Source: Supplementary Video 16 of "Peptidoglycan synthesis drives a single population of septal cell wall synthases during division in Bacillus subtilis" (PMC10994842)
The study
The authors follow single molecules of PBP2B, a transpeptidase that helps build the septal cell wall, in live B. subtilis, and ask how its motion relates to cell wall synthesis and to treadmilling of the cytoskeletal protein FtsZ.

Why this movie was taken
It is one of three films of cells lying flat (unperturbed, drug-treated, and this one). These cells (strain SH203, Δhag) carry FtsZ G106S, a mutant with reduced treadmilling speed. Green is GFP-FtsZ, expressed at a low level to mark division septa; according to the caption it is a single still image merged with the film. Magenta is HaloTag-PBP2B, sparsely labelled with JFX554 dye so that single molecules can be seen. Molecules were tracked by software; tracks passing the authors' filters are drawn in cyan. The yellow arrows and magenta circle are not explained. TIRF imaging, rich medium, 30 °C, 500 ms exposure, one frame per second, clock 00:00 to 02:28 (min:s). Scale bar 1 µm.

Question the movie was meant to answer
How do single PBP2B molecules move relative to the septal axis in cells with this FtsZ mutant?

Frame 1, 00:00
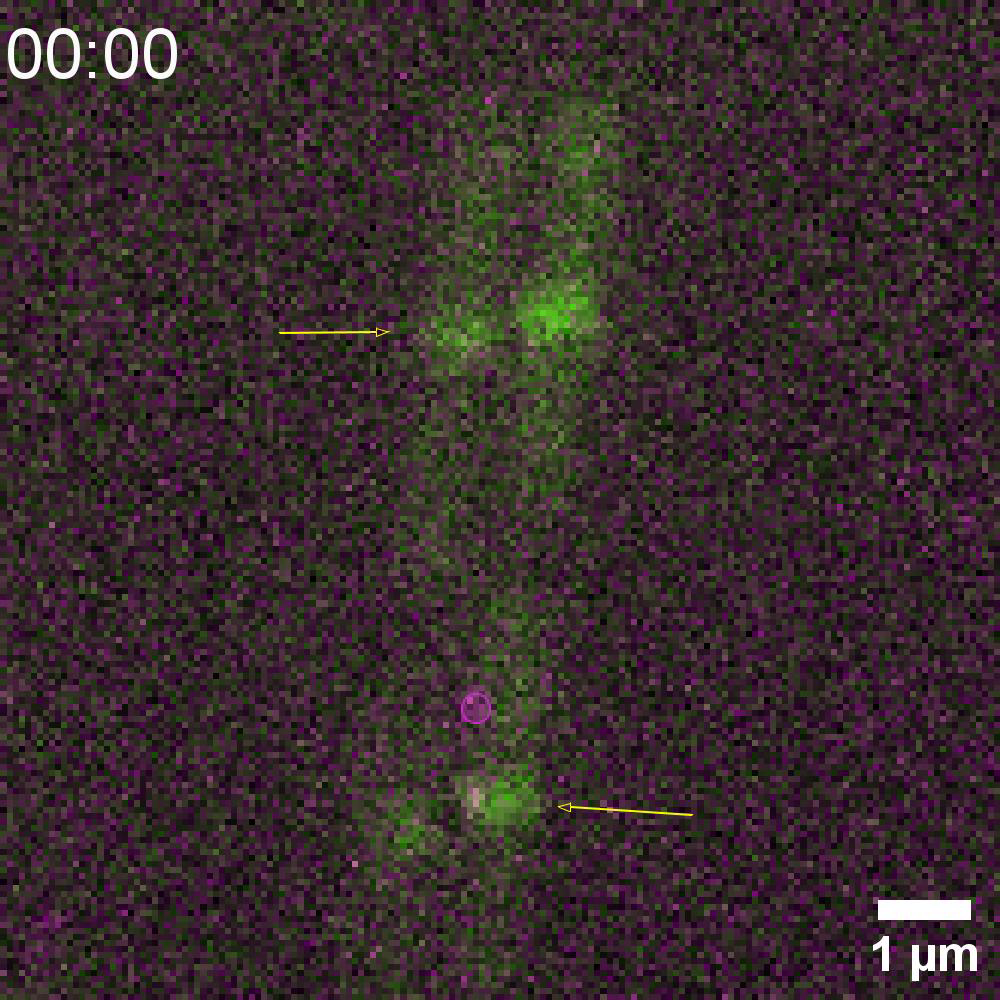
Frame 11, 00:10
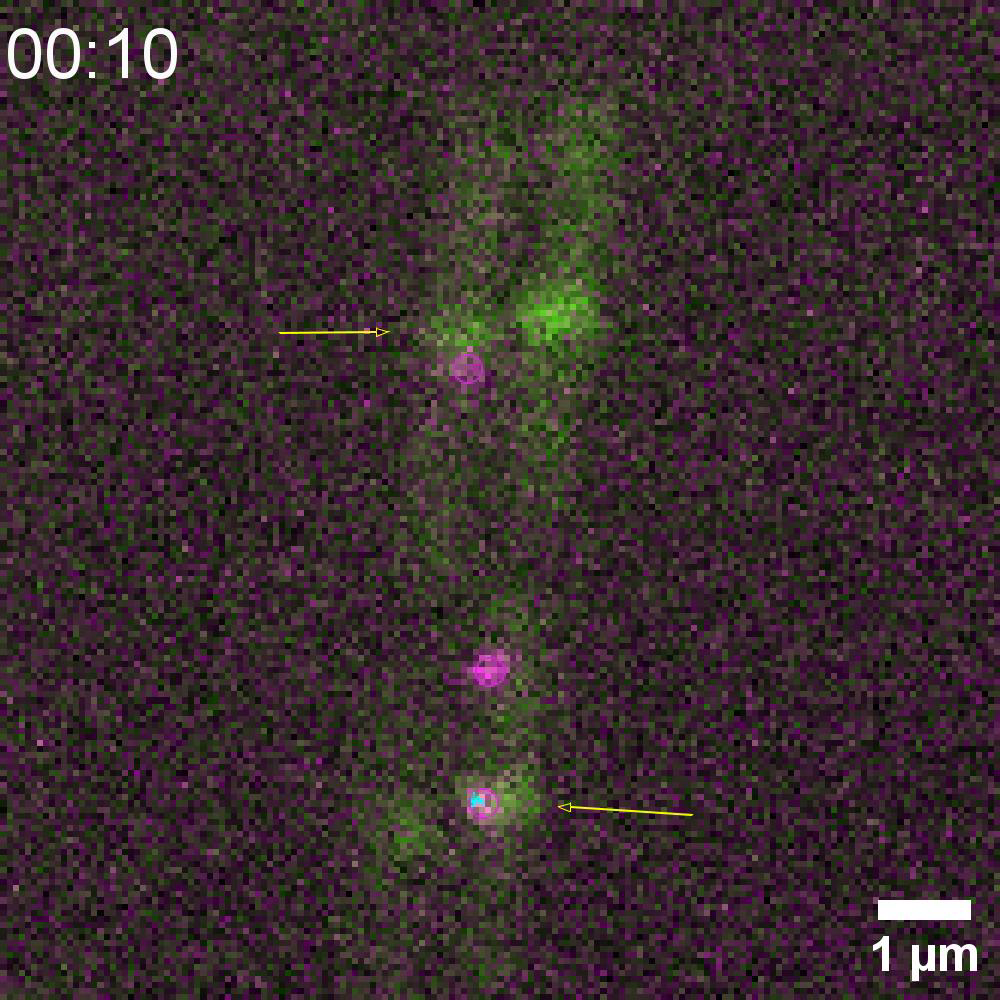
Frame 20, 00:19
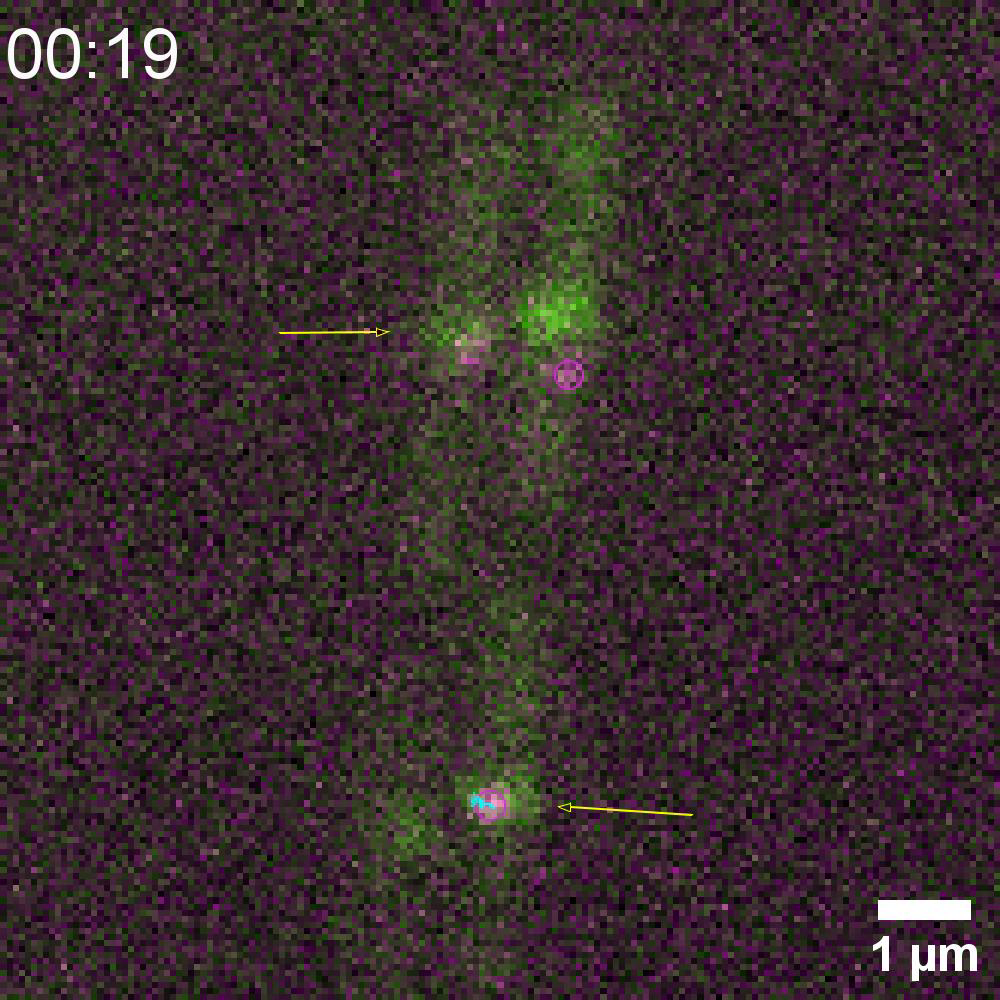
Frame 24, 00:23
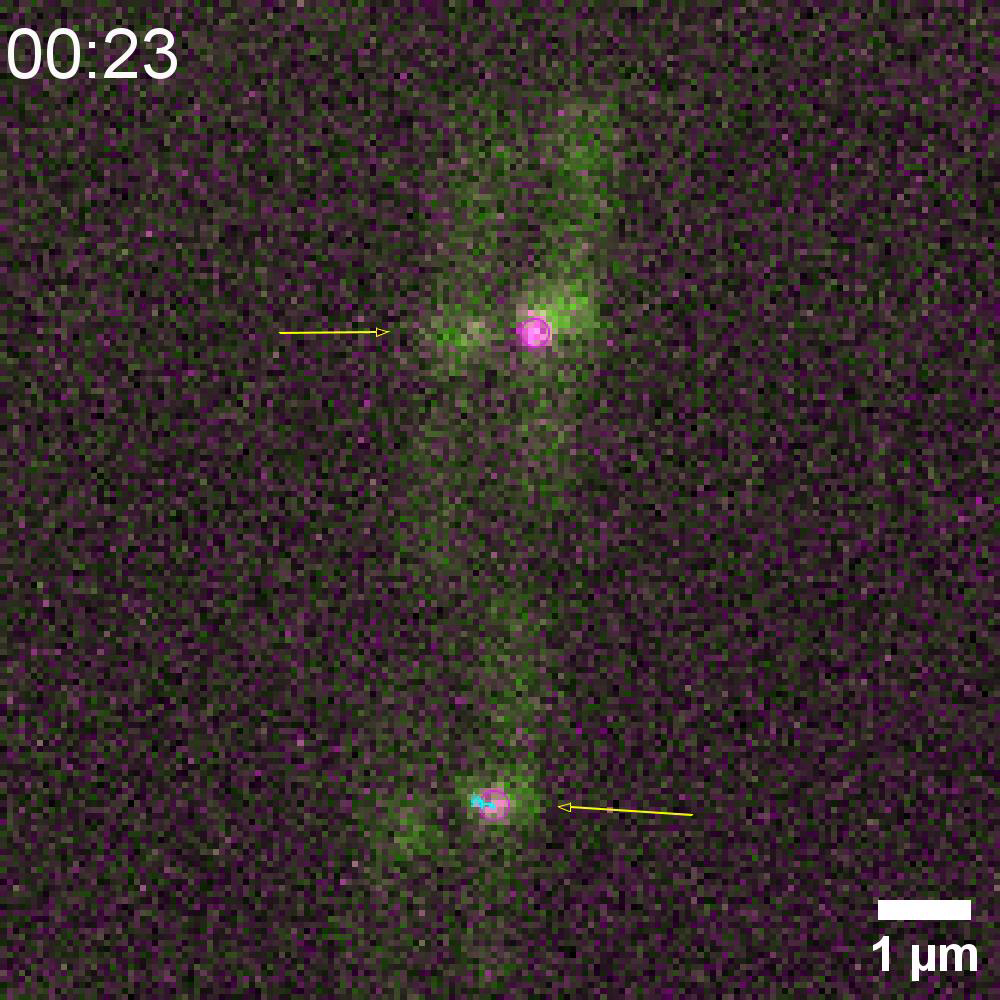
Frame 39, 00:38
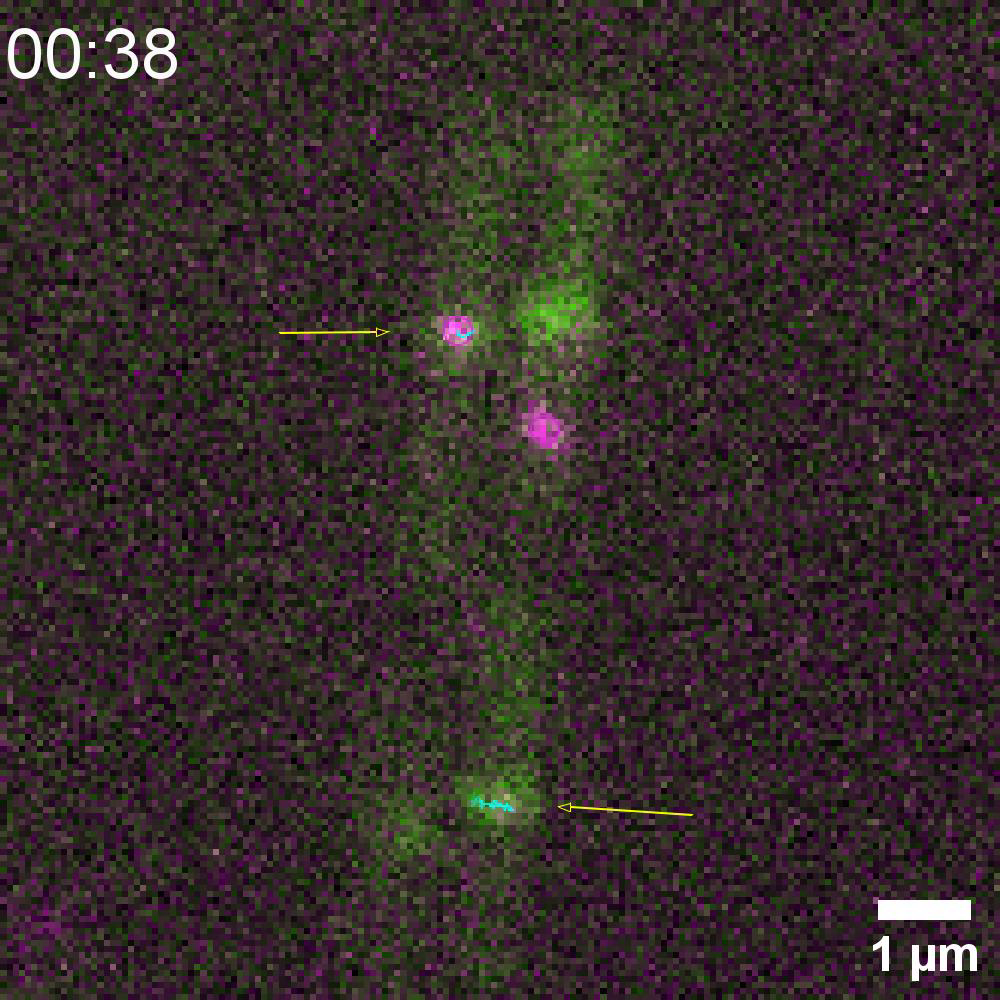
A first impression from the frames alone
Septal PBP2B runs out, back and out again along the same path at similar slow speed. Seen: from 00:00 to 00:34 the PBP2B signal crosses about 0.37 µm of the septal axis. It then slides back about 0.17 µm by 00:49 and goes out again by about 0.2 µm until lost near 01:08. All three legs measure near 10-14 nm/s, and a weak trace bridges the first turn. Inference: one synthase complex may switch direction without leaving the septum, keeping the same speed. That fits a machine re-engaging another strand or site better than free diffusion. Switching to an oppositely directed FtsZ filament is also possible. A third option is a molecule circling a constricted ring, seen in projection. The second turn, part-way along the earlier path, argues against simple circling. A second labelled molecule taking over during the dim spell is not excluded.

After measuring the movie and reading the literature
Wall-building enzyme reverses twice at division site
In one bacterium with slowed FtsZ, a single glowing spot of the wall-building enzyme PBP2B moved along the division site, turned back, and turned again without leaving, at about 11-16 nanometres per second; the authors already report such direction changes for this enzyme.

The observation is real, as one event. In the lower arrowed septum of this FtsZ G106S cell, a PBP2B spot crosses part of the division site, turns back, and turns again before it is lost. I rebuilt the magenta channel at native pixel size, removed the drawn overlays and fitted the spot frame by frame. The kymograph is one unbroken N-shaped line. Two turns, at frames 37 and 51, are strongly favoured over one or none, with speeds of +10.8, -13.8 and +14.7 nm/s. The first leg is somewhat slower, so 'same speed' is approximate. A spot on the other septum moves the opposite way during the last leg, so drift does not explain the second turn. Diffusion rarely makes so clean a zigzag (about 1% of simulations).

Is it one complex? Probably, but a bleaching-step test is not possible here, because brightness changes smoothly with position. The first turn happens while the spot is dim, yet the signal never disappears, does not jump and does not broaden. Against this, the return leg is dimmer than the other two at equal positions, the dim place lies near the middle of the FtsZ band, and brightness partly follows that of the other septum, so focus may contribute. The second turn is bright and lies midway along the first path, which does not fit simple circling, although the third leg is shifted about 20 nm sideways and no circling model was fitted.

The behaviour is not special to this mutant. A turn appears in 2 of 5 other movies: an untreated vertical cell (SV2) and a PC190723-treated flat cell with treadmilling arrested (SV15). It is not clear in SV14, SV9 or SV10. Among G106S septa it is 1 of 4. The SV15 example means that hopping to an oppositely treadmilling FtsZ filament is not required, at least there.

The paper reports the phenomenon. It states that 29% of processive runs end in a direction change, marks a double turn in Fig. 1c, and proposes that several synthases in one complex pull in opposite directions. The same group found reversal and tug-of-war in the elongasome. Its figures that I opened show no reversal in G106S (Fig. 3b), and the drawn track here stops near the first turn, probably because no frame gaps were allowed. The table of transitions by condition was not available, so I do not call the mutant case unreported. Mechanism is untested. This is a clean example of a known behaviour.

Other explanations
1) A second labelled molecule takes over in the dim spell: about 10%. For: amplitude falls to 40, and leg 2 is dimmer at equal position. Against: no position gap, no widening, signal never zero; it does not explain the bright second turn. 2) Circling a constricted ring seen edge-on: about 7%. For: first turn is dim; leg 3 is offset about 20 nm across the axis from leg 1 (SEM about 6, autocorrelated). Against: second turn is about 200 nm short of the start, bright, and legs are near-linear. No explicit circling model was fitted. 3) Diffusion: about 3% (simulation p about 0.01, MSD exponent 1.7). 4) Switching to an opposite FtsZ filament (a mechanism within the one-complex reading): not directly tested here. Paper speeds for G106S are about 25 nm/s for FtsZ and 7 for PBP2B (Fig. 3e), and one turn is seen under PC190723, where treadmilling is arrested (1 clear septum of 2), so switching is not required there. 5) Stage drift or overlay artefact: not supported.

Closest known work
PMC10994842 (source, opened): nearest; same protein and a double reversal in one track; differs in being untreated and vertical. PMC11208587 (opened in passages): B. subtilis elongasome frequently reverses and pauses, explained by tug-of-war; different machine, sidewall. PMC6386697 (opened in passages): S. pneumoniae PBP2x:FtsW moves directionally independent of FtsZ; passages returned do not show PBP2x reversal. PMC10994846 (opened by word search only, no match for reversal terms): S. aureus FtsW/PBP1 processive motion independent of treadmilling. PMC9525312 (abstract only): E. coli FtsN-FtsWI slow synthesis track. Left as new: at most one clear G106S example in a flat cell.

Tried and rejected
Reading the drawn overlay as the molecule's path: rejected, the cyan tail outlives its track. First SV15 kymographs missed the arrowed septa and were redone. A three-turn model (pause at frames 49-53) is not better by BIC. Position-dependent TIRF dimming is only partly supported, because of the green profile, the dimmer leg 2 and the 0.62 amplitude correlation with the other septum. Reversal frequency per condition not scored: too few tracks.

